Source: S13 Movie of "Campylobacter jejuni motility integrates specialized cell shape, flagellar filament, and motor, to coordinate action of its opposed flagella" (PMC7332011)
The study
The authors film C. jejuni 81-176, a bacterium with one flagellum at each pole, to ask how the two flagella are used in swimming and what cell shape and filament composition contribute. They also compare the group behaviour of wild-type (helical) and Δpgp1 (straight) cells in oxygen gradients.

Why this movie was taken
It is one of the single-strain aerotaxis recordings made before the two strains were mixed and competed. This file is wild type; Δpgp1 is in a separate movie. Single panel, low-magnification dark-field (10× objective), no fluorescent label: bright signal is scattered light. Cells are in a chamber built with double-sided tape, and the authors take oxygen to be higher at the taped edges. The frames carry no labels, so which feature is the tape is not marked; the bright left side is probably the taped border. The medium is not stated for this movie. Area 1250 × 780 µm, 500 s. Stated capture is 1 frame/s, but the file has 250 frames, so probably about 2 s per frame. No printed clock or scale bar.

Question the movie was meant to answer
Does the distribution of wild-type cells in the chamber change over time, and if so where, how soon and in what form?

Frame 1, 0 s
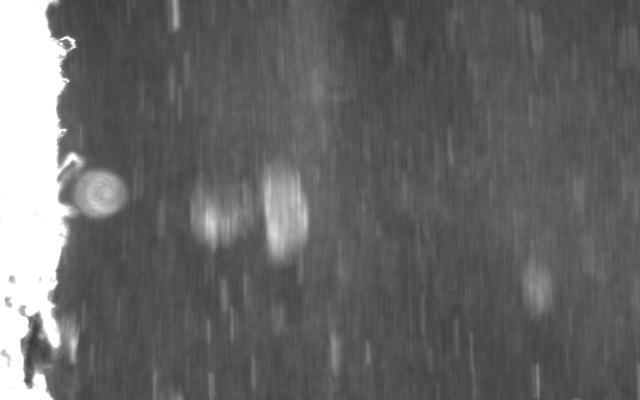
This chamber holds a crowd of wild-type *Campylobacter jejuni*, helical cells with a flagellum at each pole. Other work shows that the lagging flagellum pushes while the leading one wraps around the body and also drives it forward, and that the two swap roles when the cell reverses. The species is a microaerophile: it respires oxygen but is harmed by too much. Chemotaxis and energy-sensing receptors bias reversals, so cells can gather where oxygen suits their respiration. Here oxygen is thought to enter at the taped edge, probably the bright, ragged border, while respiring cells deplete it further in. The experiment asks whether that gradient reorganizes the population.

At this moment the liquid, rather than the flagella, dominates transport. Fine specks and large clumps alike are drawn into parallel streaks along the border, whereas independent swimmers would point in many directions; the flow is probably left over from filling the chamber. The round body beside the border stays unsmeared, so it is probably stuck there. Cells are not individually resolved, and their scattered light forms a weak, fairly even haze with no dense band along the border. The population therefore shows no clear aerotactic pattern yet, although flow could hide or disperse one.

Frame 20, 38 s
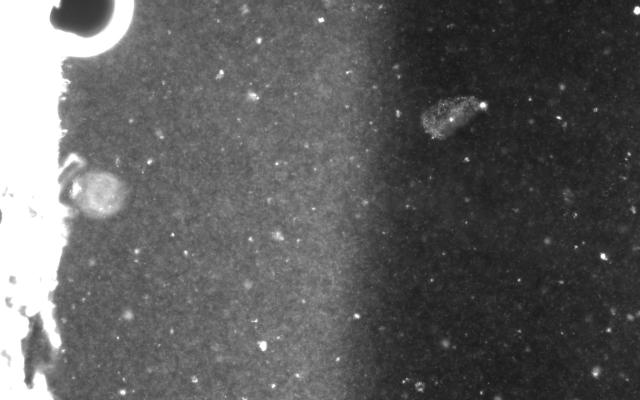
The wild-type cells are now redistributing themselves, leaving the chamber interior and gathering on the side of the taped border. The liquid flow dies down over the first 12 s or so, and a diffuse band of cells appears parallel to the border as it fades. By 38 s its inner edge has sharpened and shifted perhaps 100–200 µm toward the border, while the interior has darkened. Large clumps remain bright and nearly stationary in the darkened zone, so neither lost illumination nor bulk drift readily explains the moving front; residual flow may have shaped the band's early tilt.

The interior cells have probably respired away their oxygen, and energy taxis now favours runs up the gradient. The haze is densest at the inner front, still roughly 550 µm from the border, rather than against the tape. Cells may be settling at a preferred low oxygen level, or tracking an oxygen front they deplete themselves; oxygen is not measured. An air bubble has entered beside the tape, but the front does not bend around it.

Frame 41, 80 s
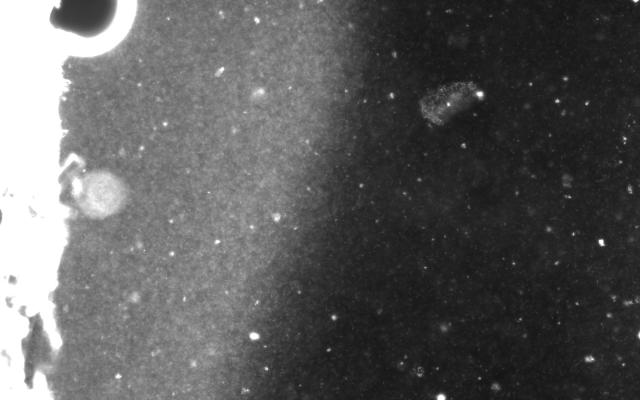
The wild-type population keeps retreating from the interior, but the retreat is now uneven. The inner front tilts progressively: it moves roughly 190 µm toward the border at the end far from the air bubble (about 4–5 µm/s) but only about 60 µm at the bubble end. A large clump once inside the band is left at its dark edge after drifting only about 25 µm, so the cells are mostly swimming past it rather than being carried. Cells that merely stopped would still scatter light, so the darkening behind the front means that cells have left.

*C. jejuni* typically swims at tens of µm/s, so this slower front fits a biased random walk, or cells tracking an oxygen boundary that retreats as they respire. The bubble may supply extra oxygen and hold cells farther out nearby. That would qualify my earlier remark that the front ignores it, although the edge slants rather than curving around the bubble, so uneven supply along the tape or weak residual flow could also explain the tilt.

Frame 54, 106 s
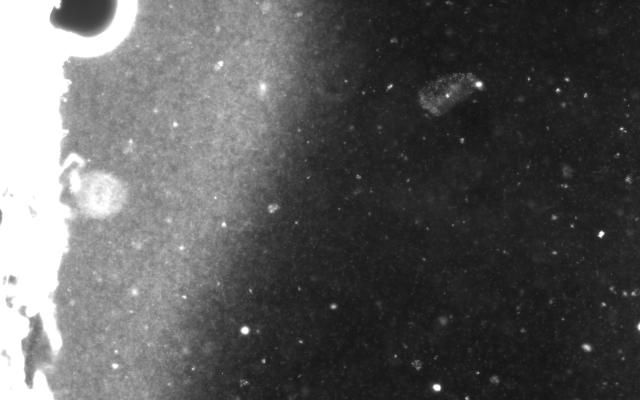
The wild-type cells are still crowding toward the taped side, and the retreat has now reached the bubble end too. There the inner front moves roughly 80 µm toward the border in 26 s, against about 130 µm at the far end (nearly 5 µm/s), so the tilt grows further. If the bubble supplies oxygen, it has slowed the retreat there rather than stopped it. Clumps in the front's path shift only about 20 µm, largely along the border, and end up at its edge or in the dark zone, so swimming still explains the shift better than flow.

The densest haze remains just outside the front, with thinner haze continuing to the border, so cells are not simply piling up at the tape. Compressing the population probably concentrates respiration in a narrower strip. Oxygen would then penetrate less far, moving the preferred level outward and drawing cells after it. Near the bubble, a faint shoulder trails the dense band, perhaps cells that respond late or swim less efficiently.

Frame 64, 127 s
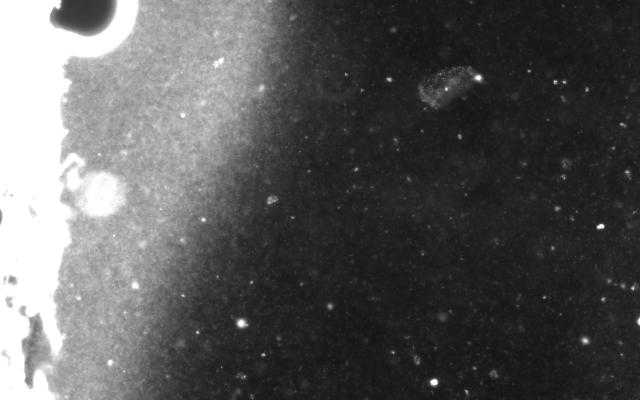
The wild-type cells are still advancing on the taped side, and the advance remains uneven: in 21 s the inner front moves roughly 50–60 µm near the bubble (about 2.5 µm/s) but 75–95 µm at the far end (about 4 µm/s). The far end has slowed a little from nearly 5 µm/s, and the bubble end has slowed slightly too. Far from the bubble the population is squeezed into a strip about 200 µm wide, where cells are probably nearing the oxygen source and their preferred level has less room to shift. Near the bubble the strip remains about twice as wide.

The shoulder behind the front near the bubble has faded and the edge has steepened, so many of its cells probably responded late and have now joined the band.

Most clumps still drift mainly along the border. One small speck at the front moves about 40 µm toward the tape, though, while another within the band moves away, so weak local circulation may accompany swimming.

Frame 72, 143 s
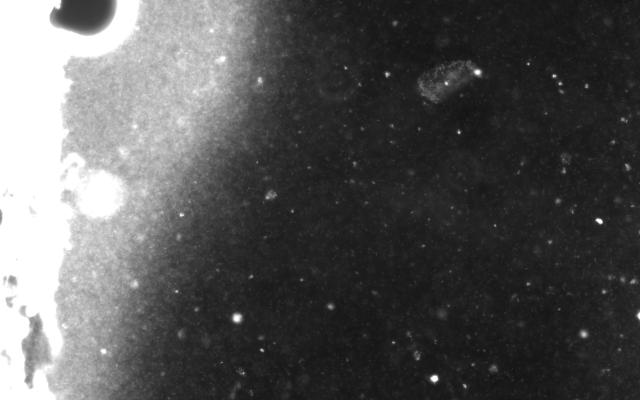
The wild-type cells are still withdrawing toward the taped side without stalling: the inner front moves roughly 45–60 µm along its length in 16 s, about 3 µm/s. I suggested that the far end had little room left to shift, but it keeps nearly the same pace. There the haze is now bright right up to the border, whereas nearer the bubble thinner haze still separates the dense inner band from the tape.

The remaining strip scatters more light while the interior does not brighten, so the same cells are probably being packed more tightly. Their combined respiration would keep shortening oxygen's reach and drawing cells outward.

Local flow may contribute more than I allowed. One small speck at the front travels about 40 µm toward the tape, nearly matching it, yet a blurred neighbour barely moves. Circulation that differs with depth could explain this, perhaps driven by the dense cells themselves. Larger clumps shift only 10–25 µm, so swimming remains the main explanation.

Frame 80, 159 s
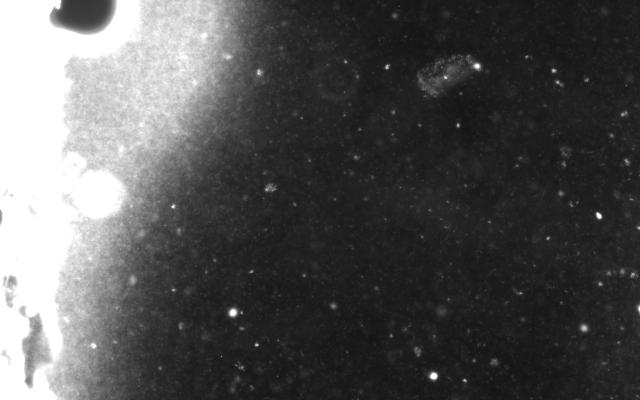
The wild-type cells are still condensing toward the taped side. The inner front moves roughly 40–50 µm along most of its length in 16 s, keeping the pace near 3 µm/s, and the cells left outside it become sparser. Beside the bubble, the haze brightens and fills in toward the tape, so the thinner zone there is disappearing. Preferred oxygen levels have probably shifted outward as the compressed population respires harder.

The front now bends: it bulges beside the bubble, then cuts in close to the tape near the stuck round body. This strengthens the idea that the bubble supplies extra oxygen and weakens my earlier objection that the edge merely slants. An uneven seal along the tape could still contribute.

Near the bubble, a bright speck drifts about 15 µm inward while the front retreats, whereas specks farther along move about 20 µm tapeward. Weak circulation therefore persists, but the cells near the bubble are apparently advancing against it, which supports directed swimming.

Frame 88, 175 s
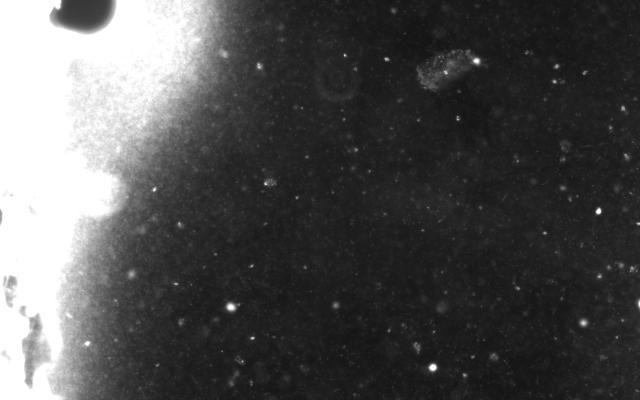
The wild-type cells are now packing against the probable oxygen sources, rather than merely forming a dense inner band. Beside the bubble, the haze brightens steadily until it saturates, first next to the bubble and then spreading along the border. Saturation hides how steeply density rises there. The inner front retreats roughly 30–50 µm in 16 s, or 2–3 µm/s, so the pace is similar or slightly slower. Cells also thin out on the interior side of the stuck round body, while the bulge beside the bubble persists.

Respiration by the crowded cells has probably confined usable oxygen to a thin layer near the tape and bubble. The concentration there may otherwise be repellent, so crowding could make it tolerable by lowering it.

Most clumps drift only about 10 µm, mainly along the border. One small speck near the round body travels about 50 µm toward the tape and bubble, while a close neighbour moves about 10 µm. Besides depth-dependent flow, it could be a small aggregate propelled by its own cells.

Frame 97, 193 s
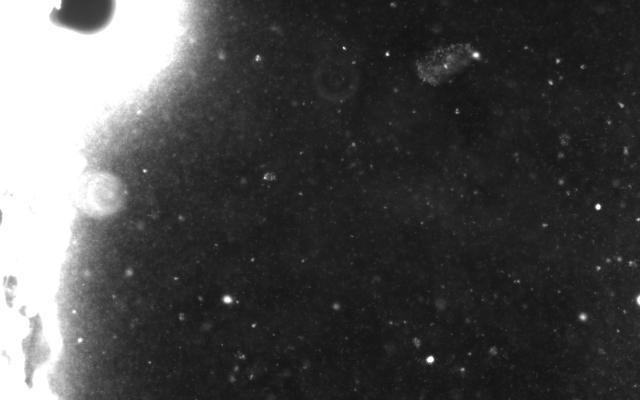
The wild-type cells are now collapsing into a compact, sharply bounded crowd against the taped border and bubble. The outer haze beside the bubble retreats roughly 30–60 µm in 18 s, still about 2–3 µm/s, while the saturated zone spreads along the tape toward the stuck round body and erases the remaining thinner patch. The edge steepens as cells leave its outer side and density rises within. Glare from the crowd still hides its peak density.

Cells also clear from around the round body, whose glow dims until its inner rings show; those above or below it have probably moved toward the tape. At the far end, the strip beside the tape barely shifts but loses about a fifth of its scattered light, so cells there are leaving rather than packing tighter. Dark gaps within the tape brighten slightly as that neighbouring strip dims, so some cells have probably moved in under the tape; others may have moved along the border toward the bubble.

A speck at the edge beside the bubble drifts only about 10 µm in 8 s as the haze around its outer side thins, favouring swimming over bulk flow. Another, near the round body, moves about 40 µm toward the bubble, so local circulation or self-propulsion remains possible.

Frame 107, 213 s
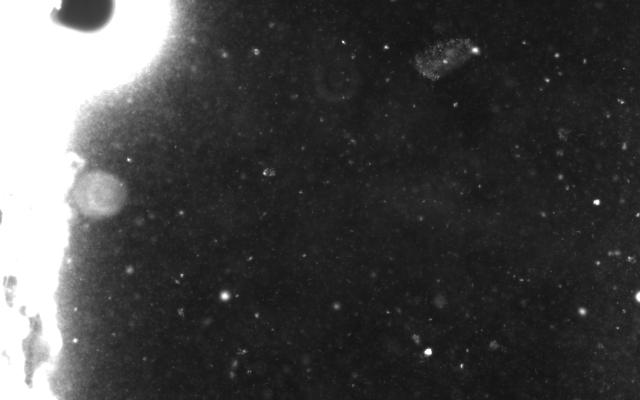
The wild-type cells are still drawing in toward the bubble and tape, and the crowd is now losing ground everywhere else. Beside the bubble, its saturated edge retreats about 20–30 µm in 20 s, just over 1 µm/s, and its fainter outer haze somewhat faster. The sloping shoulder between the bubble and the round body gives up 40–50 µm, so cells there are still leaving. At the far end the strip beside the tape stays put but dims by roughly a quarter. Visible haze falls in both regions at once, so cells are not merely shifting from one to the other. Some have probably packed into the saturated zone, where scattered light no longer reports density, or gone in beneath the tape, whose gaps stay bright.

Cells clear so completely just above the round body that a jagged edge emerges, probably the tape itself.

The speck beside the round body steadily travels another 40 µm toward tape and bubble, as fast as the slowing front. Its blurred neighbours move under 10 µm, so local flow may assist the final packing, but whole-depth drift is unlikely.

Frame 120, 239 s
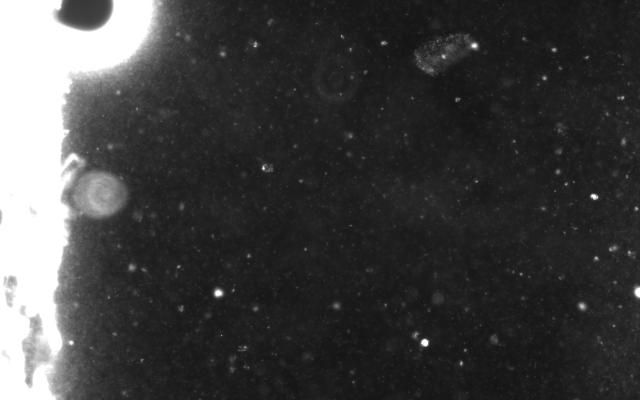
The wild-type cells are now drawing in around the air bubble, making it the likely focus of this crowd. The saturated haze forms an arc nearly concentric with the bubble, and its margin shrinks from roughly 110 to 75 µm from the bubble's rim in 26 s, just over 1 µm/s. The sloping shoulder toward the round body disappears as cells leave it. This geometry strongly supports the bubble as an oxygen source, probably surrounded by a respiring layer that consumes oxygen as it diffuses outward.

Cell departure uncovers a jagged, stationary edge between the bubble and round body, almost certainly the tape. At the far end the strip of cells outside the tape goes on emptying, losing about another third of its light. Little haze replaces it anywhere in view: the visible population is thinning even as it gathers. Cells may be hidden in the saturated skirt, beneath the tape, whose gaps are still bright, or around the part of the bubble outside the field.

Large clumps drift about 10–20 µm, less than the crowd's margin moves, so swimming remains the best explanation, with weak flow possibly helping.

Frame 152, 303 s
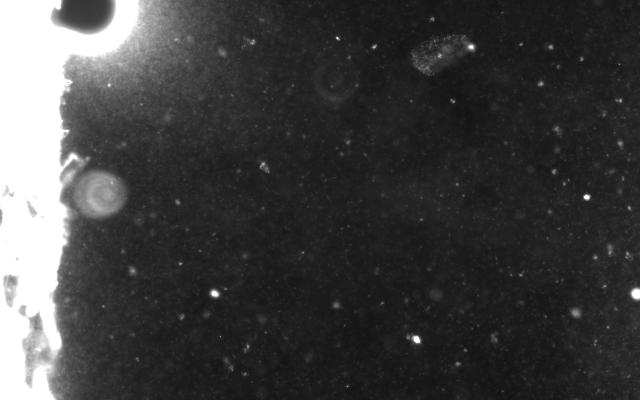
The wild-type cells first finish contracting around the bubble, then begin spreading back out from it. The saturated crowd's margin shrinks from roughly 75 to 57 µm from the bubble's rim by about 255 s, when the field holds less visible haze than at any earlier time, and then holds. From about 270 s a grainy haze creeps out, and around 287–300 s it surges into the interior while the saturated skirt shrinks to about 45 µm. By 303 s it reaches some 150–200 µm beyond the compact crowd. It fades gradually and lacks the sharp edge of the earlier front, which suggests cells dispersing rather than a band tracking one oxygen level.

The slow drift along the border, toward the bubble end until now, stops at about 250–270 s and then reverses. At only 0.1–0.3 µm/s it cannot carry a haze that spreads at several µm/s, and a speck just outside the crowd even drifts about 20 µm toward the bubble and tape, so outward swimming explains the spread better. Perhaps dense respiration exhausted local oxygen and erased the directional cue; alternatively, oxygen now reaches farther and repels cells from its source. Dark gaps in the tape reappear too, so cells may also be leaving from beneath it.

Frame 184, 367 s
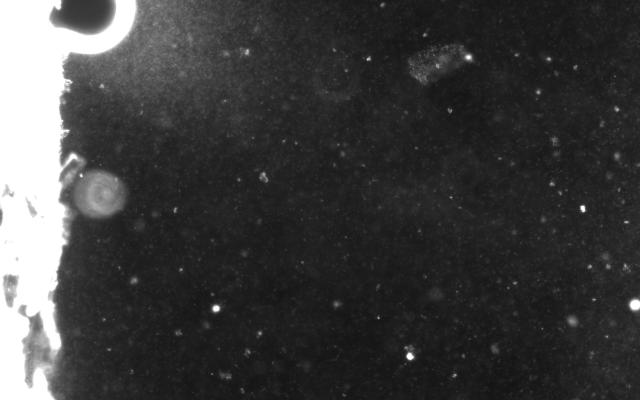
The wild-type cells are now draining from the zone next to the bubble and spreading into the interior as a dilute cloud. Between 303 and about 335 s, the bright skirt hugging the bubble fades, while the grainy haze broadens to roughly 250–300 µm beyond it. By 367 s the haze beside the bubble has lost about half its brightness while that 100–150 µm farther out has hardly changed, leaving a nearly flat plateau close to the bubble that slopes away inward. No empty gap separates the cloud from the bubble. A flattening profile is what undirected dispersal would give, so avoidance of risen oxygen is possible but not shown here.

The remaining rim, about 40 µm wide, is crisp and stationary, so much of what I called a compact crowd at 303 s was probably the bubble's own scatter.

Nearby specks drift about 15–20 µm, along the border away from the bubble end or slightly tapeward. That is a fraction of the cloud's earlier advance, so swimming still explains the spread better than bulk flow.

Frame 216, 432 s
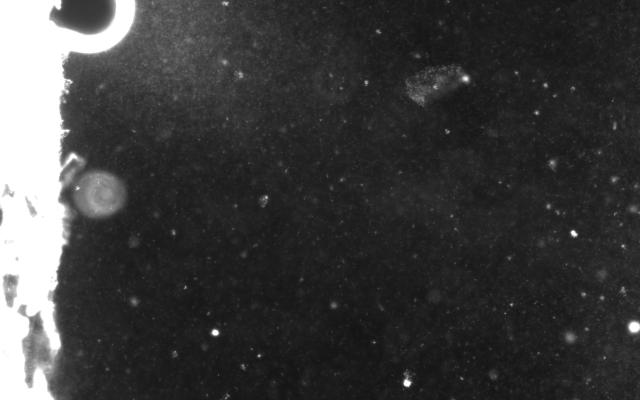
The wild-type cells are still diluting into the interior, with no new band or front forming. The haze beyond the bubble dims gradually over these 65 s, and its faint fringe reaches somewhat farther inward. It is now almost uniform for about 100 µm out from the bubble. Beside the tape just beyond the bubble a shallow darker zone has begun to appear, about 15% dimmer than the cloud's middle, which hints that cells avoid the oxygen-rich edge. With so few cells left there, respiration probably no longer draws oxygen down enough to make the edge attractive. In a model of another microaerophilic bacterium, slower oxygen consumption likewise moves the preferred zone away from the air interface (PMC6525433). A proposed *C. jejuni* redox sensor, CetZ, could mediate such avoidance (PMC3558505).

Clumps across the field now drift together along the border, away from the bubble end, by about 40–50 µm, roughly 0.7 µm/s, while the round body stays put. This is bulk flow, so it probably stretches and dilutes the cloud as well. It runs mainly parallel to the tape, however, and slightly tapeward in places, so the inward spread still points to swimming.

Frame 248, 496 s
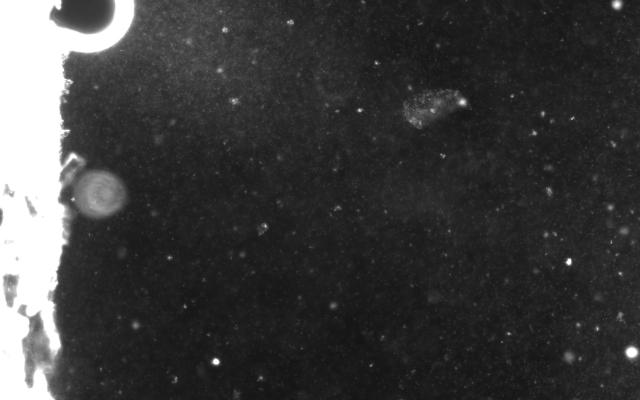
The wild-type cells have not regrouped: the cloud beyond the bubble thins a little further over these 64 s, with no sharp front or fresh crowding at the tape. Right beside the bubble the haze stays flat, but on the tape side its densest part now lies roughly 200–250 µm from the tape, with a shallow darker zone between that has deepened slightly. That fits cells avoiding oxygen-rich liquid, though the contrast is weak and unmeasured oxygen leaves it unproven.

Most clumps drift steadily along the border, away from the bubble end, by 45–55 µm (about 0.7 µm/s), yet the cloud does not clearly shift with them. Swimming probably redistributes cells faster than this flow carries them, although new cells arriving from outside the field could also hold the haze in place.

Overall, the population gathered as a moving band within about four minutes, then a remnant dispersed by the end. Crowding at the edge was therefore transient here, probably because the cells' own respiration shaped the gradient they followed. Most of the haze had already vanished by about 259 s, before the dispersal, so many cells probably left view while gathering.

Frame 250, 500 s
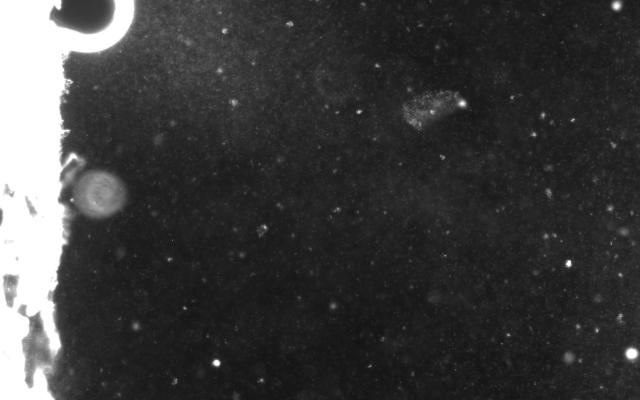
The wild-type population does not visibly change in these last 4 s. The dilute cloud beyond the bubble keeps its place and density, with the shallow darker zone still lying between it and the tape. Clumps across the field drift only about 3 µm along the border, the same slow flow as before (roughly 0.7 µm/s), while the stuck round body stays put.

The recording therefore ends with cells thinly dispersed and no second band forming. A steady cloud over so short a time cannot show whether it has reached a balance, because its earlier thinning was also too slow to see in 4 s. If oxygen has risen near the edge, as I suspect, the few remaining cells probably respire too little to rebuild the steep gradient that the dense crowd seems to have made. Testing that would need an oxygen measurement or a longer recording.

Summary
Wild-type *C. jejuni* respire oxygen but are harmed by excess, so energy taxis can draw them toward a preferred level that their own respiration shifts. At 0 s, residual flow carries a diffuse population. By about 12 s a band forms parallel to the probable taped border, and by 38 s its inner edge is sharp and the interior darker. The front then moves tapeward at about 2–5 µm/s until roughly 190 s, lagging near an air bubble. Clumps mostly fail to keep pace, drifting under 1 µm/s and mainly along the border, so directed swimming explains the front better than flow. By 193 s the cells are packed against the bubble and nearby border, while the strip beside the tape farther away is already emptying. The crowd shrinks around the bubble until about 255 s, when roughly nine-tenths of the original visible haze is gone. From about 270 s, and strongly at 287–300 s, a dilute haze spreads inward. It thins without regrouping to 500 s, and a shallow darker zone appears beside the tape only late. Self-made oxygen depletion probably drove the gathering; later oxygen recovery may have driven the dispersal.

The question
Yes: the distribution changes within about 12 s, first as a broad band, then as a moving front (38–175 s), and finally as a compact crowd by the bubble and tape (193–239 s). The frames at 0, 127 and 193 s show this clearly. The gathering is transient here, as the 303 and 500 s frames show, but not always: in another wild-type recording from the study, without a visible bubble, the crowd stays packed at the tape to 340 s. In the ΔcheY recording beside it, no front forms in 350 s, so chemotactic signalling, rather than flow, makes the band. In the companion single-strain movie, presumably Δpgp1, the band forms later and is still several hundred µm from the tape at 450–500 s; cell density and debris differ, so one pair of movies cannot rank the strains. The movie answers where, how soon and in what form, but only partly why. Oxygen was not measured, the tape is unlabelled and a bubble complicates the geometry. Glare hides peak density, and early flow may have shaped the band.

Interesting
1. The crowd contracts around the bubble, nearly concentrically by 239 s. The bubble probably supplies oxygen and competes with the tape (fairly confident). Test: compare air and nitrogen bubbles while imaging an oxygen sensor.

2. The remaining crowd disperses from about 270 s, as the slow drift along the border stops and reverses. That drift is too slow to carry the haze. Cells may be avoiding oxygen that rises once fewer respire there, or dense respiration may have erased their cue (inward spread fairly confident; cause uncertain, since the near-bubble profile mostly just flattens). Test: track single cells alongside oxygen, vary starting density, and use energy-taxis receptor mutants.

3. Most cells leave view during the gathering itself, before they disperse. Haze at the far end of the border fades after about 165 s while gaps in the neighbouring tape brighten, then darken again by 303 s. Cells probably entered gaps beneath the tape; others may have gone beyond the bubble, outside the field (loss fairly sure, although saturation prevents counting; destination a guess). Test: film the whole chamber at several depths with fluorescent cells, at fixed exposure.

